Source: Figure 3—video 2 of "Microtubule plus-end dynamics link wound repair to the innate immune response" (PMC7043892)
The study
The authors use a short pulse (1-3 s) of a 405 nm laser to make a small wound, roughly 2 µm across, in the lateral epidermis of living young adult worms immobilised with levamisole. This epidermis (hyp7) is a large syncytium under the cuticle. They film fluorescent reporters and ask how the cytoskeleton, wound repair and the innate immune response are related.

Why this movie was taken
To look directly at the microtubule network around a wound. The worm carries a GFP knock-in at the endogenous beta-tubulin gene tbb-2 (TBB-2::GFP), with no other treatment stated; grey-scale brightness reports GFP-labelled tubulin. Single panel. The caption says an asterisk marks the wound site, though none is visible in the first and last frames. The printed clock (min:s) runs from 00:00 to 13:15, about 15 s between distinct frames; whether 00:00 is just before or just after the laser pulse is not stated. Scale bar 5 µm. The microscope is not stated for this movie (a related figure panel is spinning disk).

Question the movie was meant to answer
Does the arrangement of microtubules change after a laser wound, and if so how, where and when?

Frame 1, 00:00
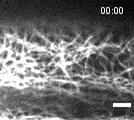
The lateral epidermis, hyp7, is a single large syncytium lying under the cuticle it secretes. Its microtubules are polymers of alpha/beta-tubulin that grow and shrink mainly at their plus ends. In other work on this tissue, most are organised without centrosomes, from dispersed sites, and their plus ends are highly dynamic even without a wound (PMC5053806). Because many nuclei share one cytoplasm, a puncture threatens a large area, and the syncytium must reseal its membrane and close the wound, which in earlier studies involves calcium entry and actin recruitment. The laser wound asks whether microtubules also reorganise around the damage.

Here the epidermis holds an interlaced network: TBB-2::GFP marks thick strands, probably bundles, that cross and converge, including one bright branched junction in mid-tissue on which several strands already point. Rounded, tubulin-poor spaces between strands are probably occupied by organelles; a few larger ones could be nuclei or vacuoles. The mesh is dense toward one end of the field and open toward the other, where separate curved strands can be followed. The dimmer flanking band is probably the lateral seam: its strands run lengthwise, it holds a large nucleus-like space, and bright mesh resumes on its far side, whereas epidermis over muscle would show parallel circumferential bundles (PMC5053806). No gap or ring singles out a wound, so the network shows no recognisable wound response yet, whether the pulse has been fired or not.

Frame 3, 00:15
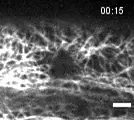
The wound has now been made: hyp7 has lost its microtubule network from a patch roughly 8 µm across in the middle of the tissue. The bright branched junction described earlier is gone, and TBB-2::GFP there falls to a weak, even haze. The pulse therefore probably fell between these two frames, making 00:00 a pre-wound view.

The cleared patch is several times wider than the roughly 2 µm wound, so direct destruction probably explains only its centre. Around it, microtubules may have been severed and depolymerised, perhaps driven by calcium entering through the breach, or been pushed aside or out of focus. Bleaching by the 405 nm light could mimic part of this loss; the haze could be soluble tubulin, but cannot settle it.

The damage is local: curved strands beyond the patch persist, though the dense mesh beside it looks thinner. A few faint threads reach the patch's edge, but no microtubule ring surrounds it yet.

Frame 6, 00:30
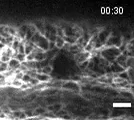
The wound remains a microtubule-free gap in hyp7, still about 8 µm across at its widest, and its margin is now sharper. The TBB-2::GFP haze inside has fallen by a further third or more. Bleaching alone would be a poor explanation, because unbleached soluble tubulin should diffuse back in within seconds. More likely, cytoplasm has been lost or displaced there, or the tissue has shifted in depth.

The network beyond the gap also dims and opens into more separate strands around rounded, tubulin-poor spaces. This is most striking in the dense mesh, but it is not confined to it: the opposite side and the flanking band lose about 15% of their signal in the same step, so a field-wide cause such as tissue relaxing to another depth, or bleaching, probably accounts for much of it. The mesh immediately beside the gap dims more, by about a quarter, so some local loss of microtubules, perhaps promoted by incoming calcium, may be added there.

A few thin, straight strands run along the gap's edges, and bundles already flank its base. These do not form a continuous ring, and no microtubules visibly grow into the gap, so the response so far is mainly loss, without recruitment.

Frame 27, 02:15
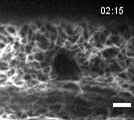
The gap is not being refilled. Over nearly two minutes the microtubule-free patch in hyp7 stays about 8 µm across, but its angular outline becomes a smooth dome. That rounding may reflect tension or swelling in the surrounding cytoplasm, or rearrangement of the strands at the margin. Because the gap stays dark this long, simple bleaching of soluble tubulin is even less likely. Probably something excludes tubulin there, such as displaced cytoplasm or material gathering at the damage; an actin-rich repair zone is possible but unlabelled here.

Around the gap the network keeps remodelling, on both sides. In the adjacent mesh, long strands give way to short, curved segments and small loops, and some thick bundles dim. Beyond the opposite margin, the bright convergence of strands breaks into finer ones. Microtubule turnover, which in other work is fast in unwounded epidermis too (PMC5053806), organelle movement and slight focus drift could all contribute.

A strand along the gap's base is now more distinct, but there is still no complete ring or clear inward growth.

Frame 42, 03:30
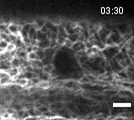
The syncytium is neither closing nor visibly refilling the gap, but its edge is becoming better organised. The gap stays about 8-9 µm across. Its base corner on the open side, already pointed before this interval, stays in place while the opposite lower flank moves in slightly and the open shoulder bulges, so the dome looks skewed; a small shift of the whole tissue contributes to this. A thin, smooth strand along the open side gradually becomes distinct from the apex to the corner. Existing microtubules have probably been pressed or bent against the boundary, though new growth along it is possible. The opposite side lacks a matching strand and the base strand noted earlier has blurred, so this is a partial border, not a ring. A nucleus or vacuole in focus could look similar, but this gap appeared within 15 s where strands had crossed, which favours damage.

The network beyond turns over unevenly. In the dense mesh, an angular bundle persists throughout while neighbouring strands fade or regroup into loops, probably around organelles. Across the gap, strands gather into a small, bright, looped cluster, which could be local bundling or strands overlapping in depth. No array points toward the gap from the open side.

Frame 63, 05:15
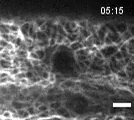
The syncytium may be starting to reclaim the edge of the gap. The base corner on the open side gradually fills with TBB-2::GFP haze and fine strands, so the gap is rounder and about 7 µm wide. Its centre stays dark, so this is shrinkage at one margin, by inflow of cytoplasm, microtubule regrowth or a slight depth shift, and not closure.

Beside that margin, a formerly tubulin-poor area gains many thin, crossing microtubules, mostly after 04:15. The looped cluster there opens into straighter strands, one running from the gap's shoulder, while the border strand now bows around the gap. New polymerisation probably contributes, though strands moving into focus could look the same. On the opposite side, the angular bundle persists and a short bright segment appears near the base. The border is still not a ring.

A similar rounded, tubulin-poor space in the flanking band, probably a nucleus of the seam and faintly visible from the start, becomes clearer, so darkness alone does not identify damage.

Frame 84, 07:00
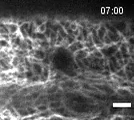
The syncytium keeps reclaiming the gap slowly and unevenly. Its base corner on the dense-mesh side fills with TBB-2::GFP haze and short, fine strands, mostly after 06:00, and the apex and the open flank each move in by about 0.7 µm, while the middle of the mesh-side flank hardly moves. The gap is now an oblique oval about 6 µm wide and 7.5 µm tall, still dark at its centre, and has lost about a quarter of its area since 05:15. Because haze accompanies or precedes the strands, cytoplasm carrying soluble tubulin probably moves back into the margin and supports regrowth there, although tissue drifting in depth could also narrow the profile.

The dense mesh turns over within tens of seconds. The angular bundle nearest the gap loosens into fine strands by about 06:00, while a thick strand forms deeper in the mesh by 06:45. A small loop by the base opens into a straighter strand, and a new tubulin-poor space appears nearby, perhaps a moving organelle.

Strands touch the shoulder and base on the other side, but most run along or past the gap. There is still no closed ring or clear radial array.

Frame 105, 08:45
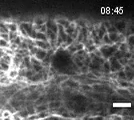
The syncytium again shows microtubules oriented toward the gap, mainly between its apex and the dense mesh. A straight strand appears there by 07:30, running to the gap's shoulder, and it persists through 08:15. By 08:45 several strands from the apical side and the mesh converge on the margin, with short bright segments meeting in a chevron over the apex. Strands on this side already pointed toward this spot before the gap appeared and lost that alignment by about 05:30, so the fan restores an earlier layout at least in part and is not purely new. Plus ends growing toward the wound could rebuild it, but so could existing strands being pulled in as the margin contracts; without a plus-end marker, the two look alike.

The gap becomes rounder, with a dark core about 5.5 µm across. Its apex edge draws in by about 0.7 µm, and TBB-2::GFP haze enters its base corner away from the dense mesh. That fits cytoplasm returning ahead of resolvable microtubules. Strands border parts of the apex and base, but the ring remains incomplete.

Deeper in the mesh, a thick bundle lying along the body reorganises after 07:30 into a crosswise one ending in a loop, so turnover continues away from the gap too.

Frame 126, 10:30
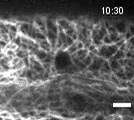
The syncytium now arranges its microtubules more clearly around the shrinking gap. Strands from the apical side and dense mesh converge on its shoulder, and a thick diagonal bundle straightens toward it by 09:45. Although the chevron over the apex breaks up, a straight strand ending at the apex remains, so the inward orientation outlasts individual strands. Growth toward the wound or bundling of existing microtubules pulled taut by contraction could explain this fan.

The gap narrows to about 4-4.5 µm in two steps, between 09:15 and 09:30 and again between 10:00 and 10:15, as TBB-2::GFP haze and fine strands occupy the mesh-side margin and the base on the open side. It stays slightly taller than wide, with a dark core. A thin strand borders the opposite side from about 09:00, and a long strand arches under the base by 09:45. Together they enclose more of the gap, though not as a clear continuous ring; the base strand may simply follow the tissue boundary.

In the dense mesh, the crosswise bundle breaks into small loops by 10:15, so remodelling is not confined to the wound edge.

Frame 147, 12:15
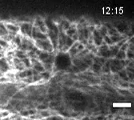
The syncytium now holds a small, round gap with microtubules converging on it, while closure slows. The gap loses its tall shape mostly by 11:15, as TBB-2::GFP haze fills the base, and then shrinks only slowly, to just under 4 µm across with a dark core; over the whole interval its area falls by about a quarter. Rounding fits even tension around a contracting margin, perhaps from actin that is unlabelled here, but refilling from one side would look similar.

The inward fan becomes more stable than the network around it. A kinked bundle ending at the apex persists throughout, and by 12:15 two mesh-side strands meet in a hook at the shoulder. Margin microtubules may be captured or stabilised there, though steady pulling could also hold them in place.

The long strand arching under the base breaks up by 11:00, so it was not a lasting part of a ring. By 12:15 a bundle along the tissue boundary instead bends up beside the gap. Across the gap, long crossing strands give way to finer ones. The border is still incomplete.

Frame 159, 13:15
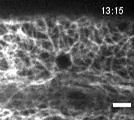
The syncytium ends the movie with its tubulin-poor gap still open, though tubulin cannot show whether the membrane beneath has resealed, and with microtubules converging on it and bordering more of its edge. The gap stays just under 4 µm across with a dark core, so closure has nearly stalled over this minute.

The fan keeps its orientation while its members change. The diagonal mesh-side bundle breaks up from about 12:45, undoing the hook, while its partner stays as a straight strand ending at the shoulder. The kinked apex bundle persists, and by 13:15 another mesh strand is distinct, running to the base corner. Something at the margin therefore probably keeps favouring this arrangement, by capturing plus ends or by pulling, although tubulin alone cannot distinguish them.

A thin strand now curves from the apex down the opposite flank, and a faint arch lies under the base. With bright segments at the apex, they make a patchy border, not a uniform ring. Overall, the response was early local loss, then gradual regrowth or rearrangement around a shrinking gap.

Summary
Hyp7 is a syncytium whose microtubules, in other work, are organised mostly without centrosomes and turn over quickly even when unwounded (PMC5053806). A puncture threatens a large shared cytoplasm, so it must be sealed locally. At 00:00, TBB-2::GFP marks a dense, interlaced network. By 00:15 the central junction is gone, leaving a gap about 8 µm across, so the pulse probably fell between these frames. By 00:30 the whole field is dimmer, with extra loss in the mesh beside the gap. The gap stays wide and dark until about 04:00, as neighbouring strands become shorter and looped. From about 04:15 the syncytium slowly reclaims the margin, with tubulin haze often accompanying or preceding visible strands. The gap is about 7 µm wide at 05:15 and 4-4.5 µm at 10:30. Microtubules converge on its apex and mesh side from about 07:30; this partial fan persists to 13:15 although individual bundles come and go. The gap rounds up by about 11:15 and shrinks ever more slowly to just under 4 µm, with a patchy microtubule border. Regrowth, pulling by a contracting margin, or both could produce this.

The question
Partly, with a clear yes that the arrangement changes. Local loss shows between 00:00 and 00:15. The gap persists at 02:15, has narrowed by 05:15, and is met by inward-pointing strands at 08:45 and 10:30. Strands on the mesh side also pointed to this spot before the gap appeared and lost that alignment by about 05:30, so the fan is partly a layout rebuilt. At 13:15 strands converge mainly on the apex and the dense-mesh side, and others border the gap incompletely; I see no uniform ring. In another movie of the study, with MAPH-1::GFP as the microtubule marker, a bright collar surrounds a small dark centre, so a ring can form.

The mechanism stays open, because labelled tubulin cannot separate plus-end growth from pulling or bundling of existing microtubules. This is one animal without an unwounded control, the pulse time is inferred, and focus drift could contribute to changes far from the gap.

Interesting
1. The gap excludes even tubulin haze for minutes and is far wider than the roughly 2 µm wound. In a different wound of this study, actin begins to accumulate in the tubulin-cleared zone within about three minutes, so repair material could fill the gap here too; displaced cytoplasm is the alternative. I am fairly sure of the exclusion, unsure of the cause. Test: image a soluble fluorescent protein, membrane and actin together, in z-stacks.

2. Most of the closure looks like refilling at the margin. After 00:30 the gap loses over 4 µm in width and height, while tissue on opposite sides draws together by only about 1-1.5 µm. The base and open flank retreat most, and the open-side tissue barely moves, so cytoplasm and microtubules probably return mainly there, with some pulling from the mesh side, apex and base. Confidence is moderate, since depth drift and strand turnover could mimic it. Test: track fiducial marks in three dimensions and cut the arched boundary bundle by laser.

3. The inward fan outlasts its bundles; the diagonal bundle present at 10:30 has broken up by 13:15. The margin may keep capturing or stabilising microtubules. Confidence is low to moderate, because a similar alignment existed before the gap. Test: track plus-end comets with an EB-family marker, with and without actin disruption, against unwounded controls.

